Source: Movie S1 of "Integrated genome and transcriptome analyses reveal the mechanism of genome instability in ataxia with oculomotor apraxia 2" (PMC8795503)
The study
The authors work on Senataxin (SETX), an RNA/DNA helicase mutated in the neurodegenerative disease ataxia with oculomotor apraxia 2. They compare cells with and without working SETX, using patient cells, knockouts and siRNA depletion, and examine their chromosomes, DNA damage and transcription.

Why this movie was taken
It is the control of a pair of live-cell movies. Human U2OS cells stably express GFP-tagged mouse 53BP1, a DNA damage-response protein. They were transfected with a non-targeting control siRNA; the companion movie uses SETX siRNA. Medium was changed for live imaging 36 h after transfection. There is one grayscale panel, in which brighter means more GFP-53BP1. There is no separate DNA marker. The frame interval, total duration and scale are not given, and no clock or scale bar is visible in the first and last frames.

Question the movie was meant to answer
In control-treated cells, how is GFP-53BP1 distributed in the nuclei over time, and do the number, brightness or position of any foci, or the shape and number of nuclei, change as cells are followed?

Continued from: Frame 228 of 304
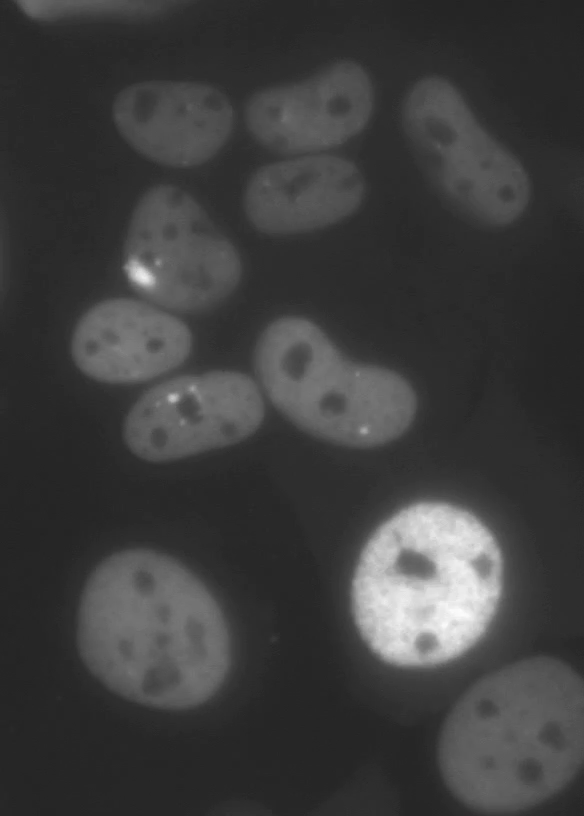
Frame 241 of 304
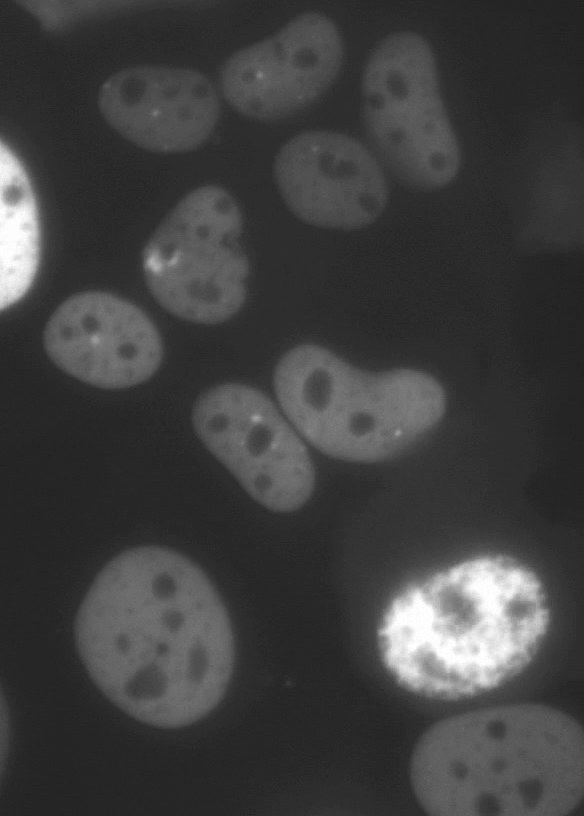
The brightest nucleus is now entering mitosis after spending the whole movie so far in interphase. Its smooth 53BP1 turns coarsely granular over the middle of the interval, then the nuclear edge roughens and nucleoli blur, as in the earlier prophase nuclei. A notch deepens, then flattens; in other work, dynein and centrosomes can indent the prophase envelope, but that is a guess here. 53BP1 remains nuclear, so the envelope is probably still intact. Its interphase has lasted at least 240 frames, about twice the full cycles of 118–129 frames in the top and central cells' daughters, and it lost its focus roughly 125 frames ago. That loss therefore cannot time its S phase. A long G1 imposed by inherited damage could explain the delay, because in other work such damage raises p21 and blocks S-phase entry (PMC5364389), but slow S or G2 is not excluded.

The lobed nucleus's response reverses: its compact 53BP1 compartment dims and opens into a few patches curving around a nucleolus. Partial repair is plausible, though nuclear turning may contribute. Its previously clear sister gains one persistent focus.

Among the top cell's youngest descendants, one hazy site promptly sharpens into a stable focus, so its earlier weakening was probably a focal shift rather than resolution. The bean-shaped cell's daughters keep their main foci.

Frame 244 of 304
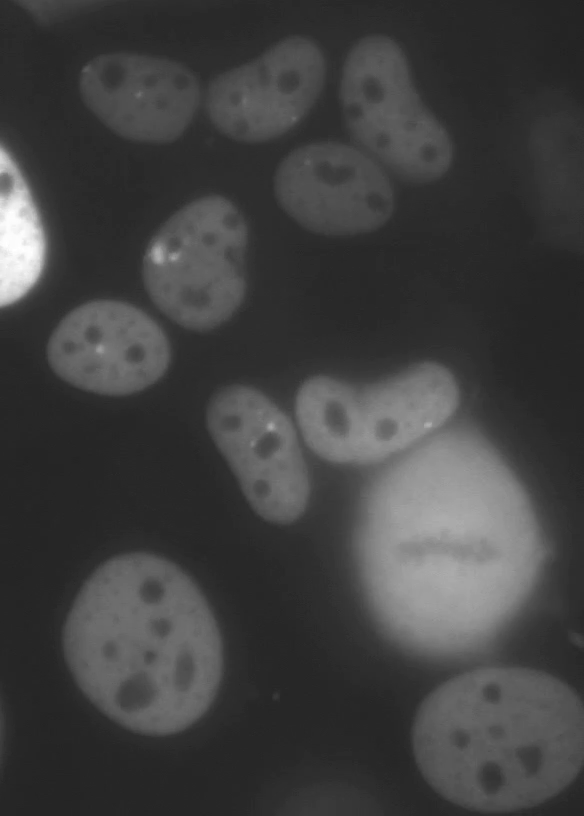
The brightest cell, confirmed as prophase, breaks down its nuclear envelope within a single frame step and releases 53BP1 throughout the rounding cell. Its chromosomes, seen as dark regions that exclude the reporter, are first scattered, as in prometaphase, then gather into a ragged tilted plate with some material still to one side, and finally a tighter plate. Spindle microtubules and kinetochore motors presumably drive this congression. The plate also turns between the last two frames, probably as astral microtubules pull on the cortex and rotate the spindle. Chromatids have not separated. Even this high 53BP1 level gives no chromosomal foci, consistent with mitotic inhibition of binding.

The cell withdraws a tapered extension as it rounds against the bean-shaped cell's right daughter. That nucleus folds more deeply, probably under pressure, yet keeps its peripheral focus, so bending does not visibly disperse bound 53BP1.

The lobed nucleus retains its clustered patches, so damage signalling there has not ended. In one of the youngest nuclei near the top, the main focus dims, perhaps through defocus.

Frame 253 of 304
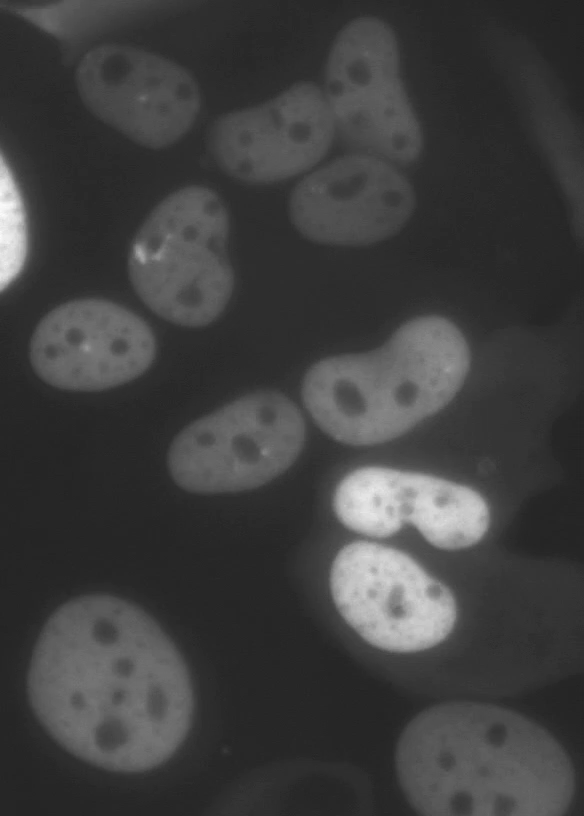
The brightest cell completes mitosis, and its daughters rapidly restore nuclear import. Its plate gives way to two dark chromosome masses in separating cells with ruffled edges. 53BP1 next begins to enter the new nuclei, slightly earlier in the upper daughter, then concentrates there as the cytoplasm clears and the cells flatten. The nuclei enlarge and small nucleoli appear; in the lower one some seem to fuse, as expected when rRNA transcription resumes. Both nuclei start indented toward the division plane. The lower fills out while the upper keeps a cleft, so lobed shapes can arise during normal reassembly. Neither shows clear foci, though their age and the high diffuse pool limit that reading.

As its neighbour flattens, the bean-shaped cell's right daughter partly unfolds, supporting mechanical deformation. Its long-lived peripheral focus fades to faint specks, through resolution or a shift out of focus as the nucleus relaxes. Its sister's focus weakens but persists.

The lobed nucleus keeps intense patches along one side, so its damage response continues.

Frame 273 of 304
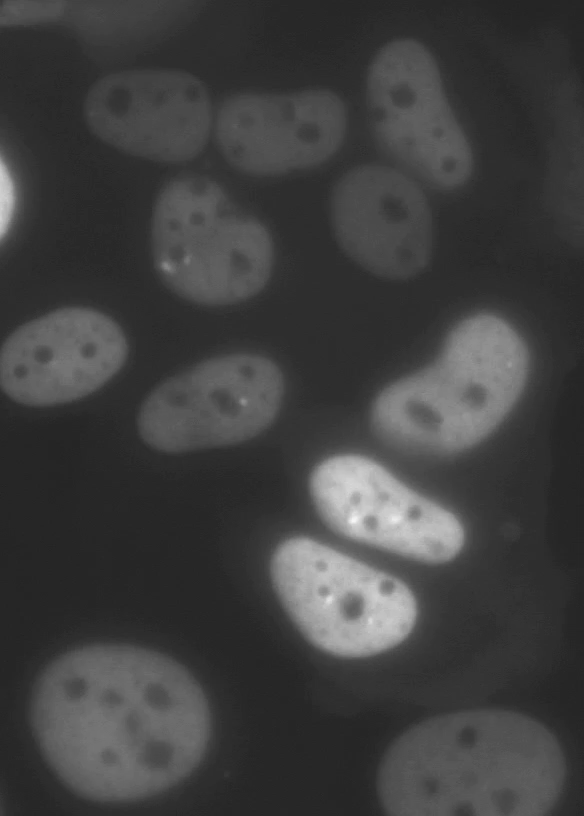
The brightest cell's daughters now mount their own delayed 53BP1 response. Both nuclei enlarge and their nucleoli become distinct before small sites appear beside them, and these strengthen late in the interval. The upper nucleus ends with two irregular patches, the lower with a compact focus and a weaker site. This repeats the post-mitotic lag seen in earlier sister pairs and fits nuclear bodies over inherited under-replicated DNA, in a mother that had shown no mitotic foci. The high diffuse pool did not hide them. The upper nucleus's cleft fills early, so it was a transient feature of reassembly.

The lobed nucleus's arc of 53BP1 shrinks to a few spots beside the same nucleolus, suggesting gradual but incomplete resolution. Among the top cell's granddaughters, two nuclei lose their visible foci; repair or S-phase entry could explain this, but softened nucleoli leave defocus possible.

The bean-shaped cell's right daughter stays bent after its neighbour flattened, so pressure alone does not explain its shape. No cell divides.

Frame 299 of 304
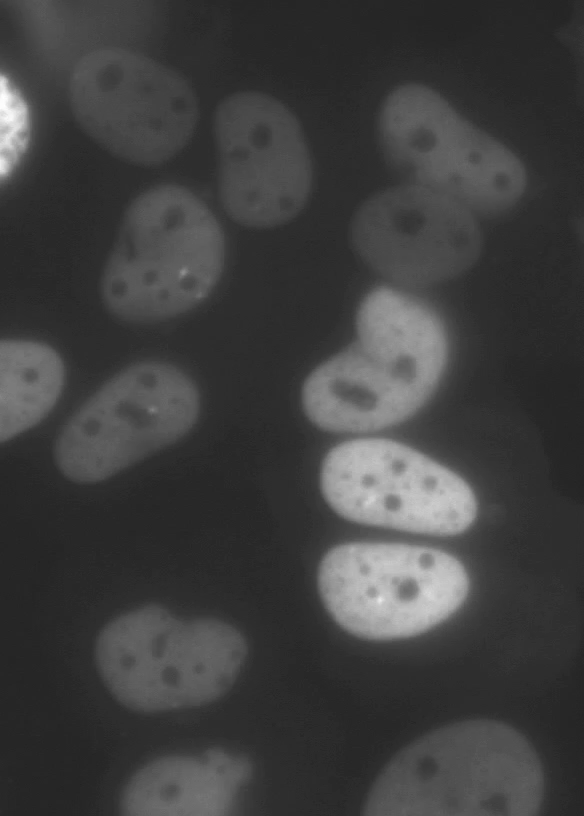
The lower-left nucleus, now the left of the two large nuclei, was evidently in G2: its 53BP1 turns granular, the nucleus rounds and rises, then its outline is lost and the cell splits. The cell is out of focus, but a faint dark chromosome plate appears, followed by two separated dark bars, so chromatids segregate. This cell carried a strong focus at the start and small ones in mid-movie, then lost the last clear one about 80 frames before division. Its interphase spans more than 280 frames, far longer than the 118–129 frame cycles of cells born during the movie, so this damage-marked control cell cycled slowly but still divided. Both daughters promptly reconcentrate 53BP1 and regain nucleoli. One nucleus is notched; the other carries a knobbly protrusion, possibly uneven envelope reassembly or mis-segregated chromatin. Neither has clear foci yet, as expected from the usual post-mitotic lag.

The brightest cell's daughters now diverge. The upper loses most of its two patches, leaving faint specks between sharp nucleoli, while the lower keeps its compact focus and largely loses the weaker site. Some inherited sites therefore seem to resolve early, unlike long-lived nuclear bodies.

The lobed nucleus rotates, carrying its spots and adjoining nucleolus together; these remaining sites persist, so repair there is still incomplete. The bean-shaped cell's right daughter folds more deeply. A very bright cell at the edge, probably the former oval upper-left nucleus, turns coarsely granular, suggesting prophase.

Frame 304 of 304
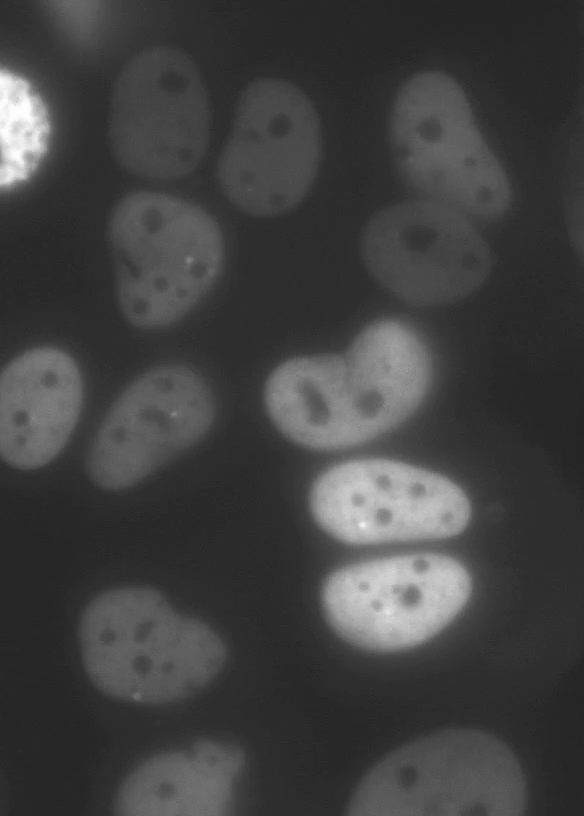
The youngest nuclei are starting to mark damage as they leave mitosis behind. The notched daughter of the recently divided large cell gains a small 53BP1 focus at its nuclear edge, which appears partway through the interval and strengthens. Its sister keeps its knobbly protrusion and shows no clear focus. This again fits delayed recruitment to inherited lesions, though a new break is possible.

In the upper daughter of the brightest cell, faint specks sharpen into one compact focus, so my suggestion that its sites were resolving early now looks wrong; they may have coalesced or returned to focus. The lower daughter's focus softens, perhaps for similar reasons.

The lobed nucleus still holds spots beside its nucleolus, so its lesions outlast the movie. The bent nucleus turns but stays folded. The very bright edge cell remains granular with 53BP1 still nuclear, so envelope breakdown is not shown and prophase remains probable.

Control cells thus acquire foci, mostly few per nucleus, and continue dividing.

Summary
GFP-53BP1 fills interphase nuclei, spares nucleoli and concentrates at presumed DNA lesions. At frame 1, four of six nuclei hold one or two foci; the dimmest reaches about six by frame 9, then falls back to two. The two largest, which lack foci, divide at about frames 57 and 69. At mitosis the envelope breaks down, 53BP1 floods the cell and the chromosomes exclude it; in other work, mitotic kinases block its binding (PMC4270212, PMC6751209). Daughters re-import it quickly but form clear foci later, usually after nucleoli return. The top cell's daughters show foci by frame 89, keep them through frame 115 and lose the main ones together by about frame 130. This probably reflects G1 nuclear bodies dissolving in S phase. Their generation, with the central cell's daughters, divides at about frames 175, 180, 187 and 198, giving full cycles of 118–129 frames. Foci appear in several of the new daughters, and one lobed nucleus builds a dense cluster that shrinks but persists to frame 304. The brightest cell divides at about frame 245, and its daughters form foci by frame 273. The lower-left cell, which carried foci at the start and in mid-movie, divides at about frame 290.

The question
In these control cells, 53BP1 stays mostly diffuse, with typically none to a few foci per nucleus (frames 1, 193, 304). Foci appear, fade and sometimes persist, moving with their nuclei; many arise after division. Nuclei multiply through repeated two-way mitoses (frames 57, 69, 175–198, 245, 290). Most remain single and oval, but several are bent, lobed or notched (frames 146, 241, 304); no clear 53BP1-containing micronucleus is seen. The movie answers the descriptive question clearly for this small field, but only partly overall: defocus, saturation and missing timing limit focus counts and lifetimes, and no DNA marker reveals missegregation. It cannot by itself show what SETX depletion changes, nor exclude damage from imaging or transfection.

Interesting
First, sister nuclei often gain foci after mitosis, and one pair lost them almost together, about mid-cycle. They may inherit matching under-replicated loci and clear them at S-phase entry; in other work, such bodies form symmetrically in sisters and are lost in early S phase (PMC5751214). I am moderately sure. Adding live PCNA, mitotic FANCD2 staining and low-dose aphidicolin would test this.

Second, the lobed daughter of a dumbbell-shaped mother concentrated 53BP1 at one tip (frames 207–241), while its sister initially stayed clear. One mis-segregated or broken chromosome could explain this. I am confident of the asymmetry, but not of its cause. H2B imaging through that division, then γH2AX staining and chromosome FISH in the same cell, would test it.

Third, the brightest and lower-left cells, which held foci at frame 1, spent at least 241 and 286 frames in interphase, about twice the cycles of cells born in the movie. Inherited damage may have prolonged G1 through p53 and p21, as in other cells (PMC5364389). I am sure of the difference but not the cause: the top cell's daughters carried foci without this delay, and recent transfection could slow cells too. A p21 reporter with live PCNA, with and without p53, would test it.

Fourth, bent nuclear shapes set soon after mitosis can last a whole cycle (dumbbell and bean nuclei, about frames 62–169), whereas the brightest cell's upper daughter lost its cleft early. Envelope assembly, crowding or lamina composition may determine persistence. Imaging lamin and H2B in sparse and crowded cultures would help.

